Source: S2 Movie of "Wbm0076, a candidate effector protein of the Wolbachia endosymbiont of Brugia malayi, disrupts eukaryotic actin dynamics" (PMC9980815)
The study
The authors express Wbm0076, a candidate secreted protein of the Wolbachia bacteria living in the nematode Brugia malayi, in budding yeast (Saccharomyces cerevisiae) and test its effects on actin and endocytosis.

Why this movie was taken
It is a control for the inducer. The yeast carry an empty vector (no Wbm0076) and were treated with 1 µM β-estradiol, the inducer of the expression system, for 5 h before imaging. Green is Sla1-GFP, an endocytic vesicle coat protein that interacts with the actin cytoskeleton; red is Abp1-mCherry, which binds actin filaments at cortical actin patches; overlap appears yellow. Two-colour TIRF shows only fluorescence close to the coverslip, so signal is lost when a patch moves deeper into the cell. Single merged panel. The printed clock runs from 00:00 to 05:53 (min:s) over 354 frames, about 1 s per frame; the caption says 352 s at 3 frames/s and the methods say 10 fps, so the true acquisition rate is unsure. The length of the scale bar is not stated for the movie.

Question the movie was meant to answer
In cells without Wbm0076 but with inducer, how do the Sla1 and Abp1 patches behave over time, how long do they last, and how do the two colours relate?

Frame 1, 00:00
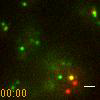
The yeast cortex is carrying many endocytic sites at different stages, as expected when each patch runs its own cycle independently. In wild-type yeast, the Sla1-containing coat assembles on the plasma membrane over tens of seconds, gathering cargo and helping to restrain the Arp2/3 activator Las17. Arp2/3 then nucleates a branched actin network, and Abp1 binds its filaments for roughly 10 to 20 s while they drive the membrane inward against turgor. After scission the coat comes off and actin disassembles.

Here several sites carry mainly Sla1, suggesting coats without much actin yet. In the cell with the strongest Abp1 signal, one such site lies near a patch bearing both proteins, probably at the actin-driven stage, and two patches showing almost only Abp1, perhaps late sites that have shed their coat. At another site, Sla1 and Abp1 overlap but are slightly offset, which could mean a deforming patch or two neighbours. The faint haze is probably unassembled protein plus out-of-focus patches.

One frame cannot establish order. The test is whether, with inducer but no Wbm0076, Sla1 sites gain Abp1 and then vanish promptly. In TIRF, vanishing may mean either inward movement or disassembly.

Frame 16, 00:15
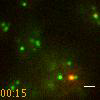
The actin-driven end of the endocytic cycle is running to completion in the most active cell. Its two Abp1-only patches fade without regaining Sla1: the one beside the double-labelled patch is gone by about 8 s, the other by 15 s. This fits late sites whose actin is disassembling or moving inward with the vesicle, which TIRF cannot separate. The double-labelled patch shifts toward Abp1 while staying in place, probably as its actin network grows and its coat begins to leave.

Coat assembly continues in parallel: a Sla1 site emerges right next to that patch and another strengthens nearby. The neighbouring Sla1-only site persists without visible Abp1, as do most sites in the other cells, consistent with a slower, more variable coat phase preceding a quick actin phase.

In the cell with the offset signals, the Abp1-rich part fades while a Sla1-rich spot remains beside it, favouring two neighbouring sites over one deforming patch.

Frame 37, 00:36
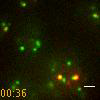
Several coats have now switched on actin assembly, giving the order a single frame could not. In the active cell, the bright Sla1-only site, present since the start, gains Abp1 in place from about 22 s and leans further toward Abp1 by 36 s. The site that emerged by 15 s follows, acquiring Abp1 between about 29 and 36 s. So Sla1 precedes Abp1, probably because coat-held Las17 becomes free to activate Arp2/3. Weaker gains occur outside this cell too: a coat in the uppermost cell takes on Abp1 at about 22 to 25 s, and one in the far-left cell does so more gradually from about 18 to 36 s, both while keeping Sla1.

The older double-labelled patch completes the sequence: it loses Sla1 by about 22 s, and an Abp1-rich patch then appears at shifting positions nearby before fading to a trace. This could be an actin-wrapped vesicle moving after scission, although separate patches cannot be excluded.

New Sla1 sites appear beside these patches, while one above them remains without clear Abp1. In the central cell, one Sla1 site fades and another strengthens without obvious Abp1, which could reflect an aborted coat or Abp1 too dim to see.

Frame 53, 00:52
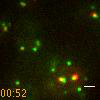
Abp1 recruitment onto a Sla1 coat repeats in the cell beyond the active one: its site, dominated by Sla1 at 36 s, gains Abp1 from about 39 to 41 s. By 52 s its Abp1 extends to one side of the Sla1, probably actin displaced from the coat, or a neighbouring site.

In the active cell, one double-labelled patch fades by about 44 s. By 47 s the Sla1 site beside it has given way to a bright double-labelled patch with Sla1 along one edge, probably a fresh actin burst in a cluster, though movement of the first patch is possible. In the other cluster, Abp1 separates from Sla1 from about 47 s. Its continuous Abp1 probably spans overlapping sites, so it cannot give a single-patch lifetime.

Two peripheral coats there strengthen, while the Sla1 site above the clusters keeps gaining Sla1 without clear Abp1, so coat duration varies widely. In the central cell, one site gains a little Abp1 from about 42 s as its Sla1 starts to fall, perhaps dim actin.

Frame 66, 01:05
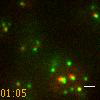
Coats keep maturing into actin patches in the active cell. A peripheral Sla1 site that strengthened earlier gains Abp1 in place only at about 63 to 65 s, so its coat preceded visible actin by well over 10 s on the printed clock. In the left cluster, Abp1 comes to dominate one end from about 58 s as Sla1 declines there, while the other end keeps its Sla1. This is probably a late site beside a younger one. In the right cluster, the displaced Abp1 fades by 58 s, leaving a double-labelled patch, and Abp1 then reappears on its opposite side by 65 s. Successive neighbouring sites explain this better than one long-lived patch.

The same handover is under way in the lower-left cell: its older coat loses Sla1 while its Abp1 rises until the two are about even at 65 s, and a new coat emerges beside it. New Sla1 also emerges near the gaining site in the active cell. The central cell's left site dims without a strong Abp1 burst, leaving abortion or weak actin possible. The Sla1 site above the clusters still lacks clear Abp1. In the distant cell, Abp1 shrinks beside persistent Sla1.

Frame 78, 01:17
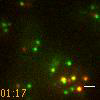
Several coats in the active cell convert to actin patches, and one peripheral site gives the cleanest handover so far: it carries mainly Sla1 at 65 s, acquires Abp1 by 67 to 69 s and is Abp1-dominated by 75 to 77 s, all without visibly moving. Coat loss therefore overlaps actin growth, probably as Arp2/3-driven invagination proceeds and Sla1 is released. The neighbouring site that gained Abp1 at 63 to 65 s also shifts toward Abp1 and is still bright at 77 s, so its actin phase lasts at least about 12 s on the printed clock. The older coat of the lower-left cell follows the same order more dimly, losing Sla1 until mainly Abp1 remains by about 75 s, so the cycle is not special to the active cell.

In both clusters the Abp1-rich side fades by about 73 to 75 s, and the Sla1 site left behind then gains its own Abp1, strengthening the case for successive neighbouring sites. The Sla1 site left of the clusters begins shifting toward Abp1, while the one above them still does not.

In the central cell, the dimming left site ends as a faint Abp1 spot, now favouring weak actin assembly over an aborted coat.

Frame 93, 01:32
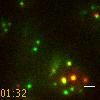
The coat above the clusters finally commits to actin assembly, showing that a late coat need not be an aborted one. It emerged by about 15 s and has gained Sla1 steadily ever since, so it was growing rather than stalled. It stays Sla1-dominated until about 84 s, gains Abp1 by 87 s and carries both proteins by 92 s. Its coat phase therefore lasted roughly 70 s on the printed clock, perhaps because cargo or Las17 took that long to reach the level that triggers Arp2/3.

The lower peripheral patch completes its cycle: it loses Sla1 first, turns Abp1-rich by about 87 to 90 s and is nearly gone at 92 s. Its Abp1 lasted roughly 27 s by the printed clock, somewhat longer than typical, though the timing is uncertain. The other peripheral patch lingers as dim Abp1. The right cluster shifts toward Abp1, while the left keeps both proteins.

The site left of the clusters dims without an Abp1-dominated phase. In the lower-left cell the older site is down to a faint Abp1 trace, while the younger coat strengthens. The central cell's faint Abp1 disappears by about 87 s, and its two coats persist unchanged.

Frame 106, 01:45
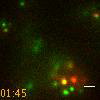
The right-hand cluster patch finishes shedding its coat while its actin remains: Sla1 declines steadily and Abp1 dominates by about 105 s, still near the same place, as expected if coat disassembly precedes actin turnover. Its left neighbour keeps both proteins but loses its Sla1-rich lower end, while the two coats below them stay Sla1-dominated and one strengthens. The upper peripheral Abp1 patch fades to a trace by about 96 to 98 s, roughly 30 s after Abp1 appeared.

The coat above the clusters drops sharply between about 94 and 98 s, at the same moment as the central cell's two coats and the lower-left coat, which blur without gaining Abp1. Independent coats should not fall together, so this is probably membrane or focus moving out of the TIRF field, and none of these drops should count as completed endocytosis. What remains above the clusters leans slightly toward Abp1 by 105 s.

Beside the fading site left of the clusters, an Abp1-rich spot appears briefly at 98 to 99 s, suggesting a short late actin stage there, although a neighbouring site is possible.

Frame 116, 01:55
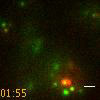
The active cell shows two sites at opposite ends of the actin phase. The upper of the two Sla1 coats below the clusters gains Abp1 in place by 115 s, while its brighter neighbour stays Sla1-dominated, so adjacent coats commit independently. The left cluster patch loses much of its Sla1 and becomes Abp1-rich by 115 s, repeating the coat-before-actin order of loss.

The coat-free right Abp1 patch dims by 108 s while shifting toward that left patch, and a bright Abp1 spot sits beside it from 110 s. This could be an actin-wrapped vesicle that left the evanescent field and came back after scission. A fresh burst at a neighbouring site would look similar, so the later spot should not simply be added to the patch's lifetime.

The coat above the clusters leans toward Abp1 at about 108 s, then fades to an Abp1 trace. The central cell's blurred coats keep their Sla1-led balance, so blurring alone does not explain this lean, and a weak Abp1-rich stage is likely.

In the distant cell, the Abp1-bearing patch fades by about 113 s, leaving weak Sla1 alongside. The central cell stays diffuse, without Abp1.

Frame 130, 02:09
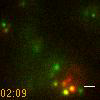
The active cell moves its two neighbouring lower coats through the same handover, one after the other. The upper coat, which gained Abp1 at 115 s, carries strong Abp1 by about 117 s and is Abp1-leaning but still Sla1-positive at 129 s. The brighter coat beside it stays Sla1-dominated until about 124 s, then gains Abp1 in place by 127 to 129 s. This lag of roughly 10 s suggests that each site triggers Arp2/3 locally. The dim Sla1 site left of the clusters also gains Abp1 by 127 to 129 s.

The left cluster patch dims as its actin phase ends. The Abp1-only spot beside it shifts toward the cell interior by 120 s, fades, and Abp1 returns slightly farther inward at 127 s, again fitting either a moving actin-wrapped vesicle or a new late-stage patch.

Between the active and central cells, diffuse Sla1 sharpens into a compact spot, either coat growth or return to focus. A peripheral coat strengthens too, while Sla1 sites in other cells largely persist.

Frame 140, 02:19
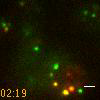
The two neighbouring lower coats keep their stagger. The older, which gained Abp1 at 115 s, is now strongly Abp1-dominated, so its coat is leaving while its actin persists for at least 24 s on the printed clock. Its neighbour, about 10 s behind, shifts from Sla1-rich to a more even mix.

The Abp1-only spots beside them lose compact signal by about 132 s and leave diffuse Abp1, consistent with actin disassembly or vesicles moving deeper. A faint spot appears farther inward at 137 to 139 s, but cannot be linked to them confidently.

Sites across several cells brighten almost together at about 137 to 139 s, including a central-cell coat that had been diffuse since about 105 s, the bright coat between the cells and the peripheral coat of the active cell. Independent coats should not synchronise this way, so a return to focus is likelier than new assembly, supporting the earlier decision not to count the dimming as endocytosis. The site left of the clusters also brightens then, but in both proteins at once, so refocusing explains most of it. Its balance still moves slightly toward Abp1, as expected after its actin switched on.

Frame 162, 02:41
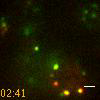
Endocytic sites in the active cell again pass through coat, actin and coat loss, each on its own schedule. The peripheral coat is Sla1-dominated until about 146 s, gains Abp1 in place by 150 s and leans toward Abp1 by 161 s, so its switch is far quicker than its coat wait. The site left of the clusters loses Sla1 progressively until mainly Abp1 remains. It stays put, with Abp1 lasting at least 32 s on the printed clock.

The older lower patch fades, and from about 150 to 157 s an Abp1-only spot lies slightly inward before vanishing, probably actin on a departing vesicle, or a separate late patch. Its neighbour turns Abp1-rich on one side by 154 s, then a double-labelled spot and a small Sla1 spot remain, suggesting successive adjacent sites.

The bright Sla1 site and the central cell's coat shift slightly toward Abp1 by 161 s. This may be early actin assembly, and would confirm that these long-lived coats are competent.

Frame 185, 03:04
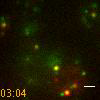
The endocytic machinery is now engaging actin in cells well beyond the most active one. The bright coat between the active and central cells turns steadily from Sla1-dominated to an even mix by 184 s, and the central cell's coat dims while leaning toward Abp1. This supports the earlier suspicion of competent coats, although neither has yet been seen to finish. In the cell with several small Sla1 coats, one gains Abp1 in place by about 169 s while its neighbours do not, so this is unlikely to be a focus change. A coat in the far-left cell also gains Abp1 by about 164 s.

In the active cell, the site left of the clusters fades by about 169 s, roughly 40 s after gaining Abp1. The lower patch becomes strongly Abp1-rich, while the adjacent Sla1 spot strengthens, probably as a separate younger coat. The peripheral patch begins losing Sla1 first and then leaves its place: from about 181 s it dims and shifts inward step by step, by more than half a scale-bar length by 184 s, where it overlies a faint Sla1 spot that was already there. Such directed, continuous motion is what an actin-wrapped vesicle should do after scission, so departure is likelier than a new site.

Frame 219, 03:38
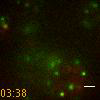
Two long-lived coats now complete the cycle, suggesting that persistent Sla1 sites in cells without Wbm0076 can be slow rather than dead. The bright site between the active and central cells still carries both proteins at 190 s, dims sharply by 195 s, leaves an Abp1-rich trace slightly displaced at 201 s and is gone by 207 s. The central cell's site ends as a faint Abp1 trace by 190 s. In the distant multi-coat cell, the patch becomes Abp1-dominated by 212 s and disappears by 218 s while its neighbours remain, arguing against focus drift.

The active cell loses its strong actin patches: the lower one fades by about 195 s, and the mobile patch that left the periphery stays over the inner Sla1 spot only until about 188 s, then travels back toward the edge as nearly pure Abp1 and vanishes by 195 s. The Sla1 spot stays behind and strengthens, so it is probably a separate coat that the moving vesicle merely crossed. By 218 s this cell carries mainly Sla1-led coats, a lull probably arising from chance timing. The lower coat shows brief Abp1 at 201 s, possibly a neighbour's departing actin.

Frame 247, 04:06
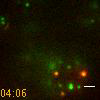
The lull in the active cell ends as three established coats trigger actin separately, supporting chance timing over a loss of competence. The peripheral site beside the scale bar goes from Sla1-led to an even mix by 223 s and Abp1-rich by 232 s. It stays bright and in place at 246 s, so its actin phase lasts at least about 23 s on the printed clock. The lowest site runs slightly ahead in the cycle, losing Sla1 and dimming to a weak Abp1-rich patch. The site left of the cell's centre stays Sla1-led until 227 s, gains Abp1 by 232 s and leans toward it by 246 s.

Between them, one coat accumulates Sla1 without clear Abp1, so neighbours' actin does not set it off. Beside it, a faint Abp1-leaning spot precedes a small Sla1 site, probably a departing patch and a new coat rather than a reversed order. Two faint sites also emerge.

In the cell at the far left, an Abp1-bearing patch fades while a new Sla1 spot forms nearby.

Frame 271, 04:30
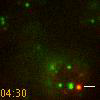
The three sites that had triggered actin now finish, while a younger coat begins its burst. The peripheral site beside the scale bar loses its remaining Sla1 by about 254 s and collapses into diffuse Abp1 by 262 s, at least 35 s after gaining Abp1. The haze fits filaments disassembling or a vesicle below the TIRF field. The site left of centre fades to a trace by 266 s; the small Sla1 spot beside its last position may be a new coat. The lowest patch brightens once more in Abp1 at about 250 s, slightly displaced toward the neighbouring coat, before fading, which could be its departing actin or a second late patch.

The small coat between the bright coat and the scale bar stays Sla1-led until 258 s, gains Abp1 by 262 s and is Abp1-rich at 270 s. Its brighter, older neighbour still lacks visible Abp1, so Sla1 abundance alone does not set the timing; that neighbour's elongated signal may contain several coats. Two other coats gain Sla1, replenishing the pool, while most coats in other cells persist.

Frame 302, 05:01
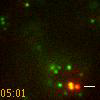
The brightest, oldest coat in the active cell finally triggers actin assembly: Abp1 appears at its lower end by 275 s and spreads through it by about 280 s. By 301 s Abp1 outweighs Sla1, although much of the coat remains. The two-lobed shape and uneven start support the suspicion that this is several adjoining coats, so its Abp1 phase of at least 26 s on the printed clock should not be read as one patch's lifetime.

Its smaller neighbour, which gained Abp1 at 262 s, sheds more Sla1 yet stays Abp1-bright for at least 39 s. By 301 s its signal lies slightly closer to the bright patch, perhaps through inward movement or a new adjacent burst.

The coat on the other side stays Sla1-led despite this nearby actin, again pointing to local control. Upper coats gain Sla1 and another emerges by about 296 s, replenishing the pool; partial refocusing may contribute where haze sharpens. Coats in other cells largely persist.

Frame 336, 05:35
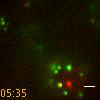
The large patch completes the handover from coat to actin. From about 303 s its Sla1 drops steadily, to about a third by 323 s and a tenth by 333 s, while Abp1 stays strong and then shrinks to one compact, dimmer spot by 335 s. Abp1 has now lasted about 60 s here, but the uneven loss of Sla1 again suggests staggered neighbouring sites. The smaller Abp1 patch closes up against it by 307 s, lingers at its edge and is essentially gone by 335 s, which fits inward movement with a vesicle or decay beside a fresh burst.

The coat on the other side stays Sla1-led until 329 s, then carries both proteins at 335 s without moving. Since the large patch switched on actin at about 275 s, this coat waited close to a minute beside active actin on the printed clock before its own quick switch, strong support for a local trigger.

Two coats at the lower edge gain Sla1, as does the bright upper one, so the pool refills. In the uppermost cell, a long-lived coat dims to a faint Abp1-leaning trace by 335 s, probably a weak actin phase, although leaving the TIRF field is possible.

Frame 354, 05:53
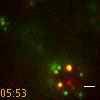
The active cell starts another actin burst at its bright upper coat, while the site that switched at 335 s moves further along the same path. The upper coat stays Sla1-led at 338 s, gains Abp1 by 341 s and leans toward it by 353 s, without moving. The earlier site also becomes Abp1-rich while keeping Sla1, as expected if actin grows before the coat leaves. A smaller coat in the group beside the upper one gains Abp1 from about 347 s, while the coats at the lower edge remain Sla1-led.

The coat-free Abp1 spot shifts toward the lower edge by 347 s and blurs at 350 s, and a spot lies back near its starting place at 351 to 353 s. This could be a mobile actin-wrapped vesicle or separate late patches.

In the far-left cell, one coat gains some Abp1 from about 350 s. The movie ends mid-cycle, but across it, inducer-treated cells without Wbm0076 repeatedly progress from variable Sla1 waiting to Abp1 gain, Sla1 loss and Abp1 disappearance. Where single sites could be followed, Abp1 lasted roughly 23 to 47 s at half height on the uncertain clock.

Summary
In budding yeast, an endocytic coat forms on the membrane, Arp2/3 builds actin that drives invagination, and coat and actin are then dismantled. Here, Sla1 reports the coat and Abp1 the actin. Sites at different stages coexist from 00:00, and most of the actin activity is in one cell. The first clear conversions come at 18 to 36 s, when Sla1 sites gain Abp1 in place, strongly in that cell and weakly in the uppermost and far-left cells. A peripheral site shows the handover well: Sla1-led at 63 s, Abp1-positive by 65 s and nearly gone at 92 s. The lower-left cell completes a dimmer handover by about 95 s. Another coat gains Sla1 for about 70 s before Abp1 joins it by 87 s. Two adjacent coats switch about 10 s apart near 115 and 127 s. A focus loss from about 95 s, reversed at 137 to 139 s, makes coats in several cells dim and return together. One Abp1 patch leaves the periphery at 181 s and moves inward and back before vanishing at 195 s. Long-lived coats in neighbouring cells finish between about 190 and 218 s. After a lull near 218 s, three sites gain Abp1 by 232 s, and new coats keep replacing spent ones until the movie ends mid-cycle.

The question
The movie answers partly. The order is clear: Sla1 usually comes first, Abp1 joins it in place, Sla1 declines and Abp1 usually disappears last. Overlap is therefore a transient stage. The frames at 01:17, 02:09, 04:06 and 05:53 show coexisting stages, and the intervening frames establish the order. On the printed clock, Sla1 waits roughly 20 to 85 s for Abp1 and lasts about 55 to 95 s in all, while Abp1 lasts about 23 to 47 s at followable sites, typically near 33 s. Absolute lifetimes remain uncertain because of the disputed frame rate, clustered sites, focus changes and TIRF loss. Inducer did not block turnover. In the study's uninduced vector movie the order is the same, but Abp1 bursts are typically shorter, about 25 s against 39 s by one automatic measure that includes clusters. With one movie each, this cannot be assigned to the inducer.

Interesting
1. Both proteins persist longer than in wild type, where Sla1 lasts about 24 s (PMC5559269) and Abp1-RFP about 18 s (PMC4114835). If the 354 displayed frames were taken at 3 frames/s, Sla1 would shrink to about 18 to 32 s, close to normal, and Abp1 to about 8 to 16 s. An incorrect clock is therefore the simplest explanation, but it may not explain why Abp1 is shorter without inducer. Confidence is moderate; original timestamps and more cells would test this.

2. Adjacent coats commit separately, and one stayed Sla1-led for nearly a minute beside active actin. This suggests local control. Other work finds that Arp2/3 switches on when Las17 reaches a threshold at a site (PMC5559269), which would fit. I am fairly confident in the independence but not the cause. Imaging labelled cargo and Las17 with Sla1 would test it.

3. One cell has far more Abp1 activity than the others. It could be a bud: productive endocytic events were about seven times more frequent along the daughter cortex than the mother cortex (PMC11451990). It could also simply be a membrane closer to the coverslip, since other cells do run the same cycle more dimly. Confidence is low; brightfield outlines, a bud-neck marker and z-stacks would separate these.

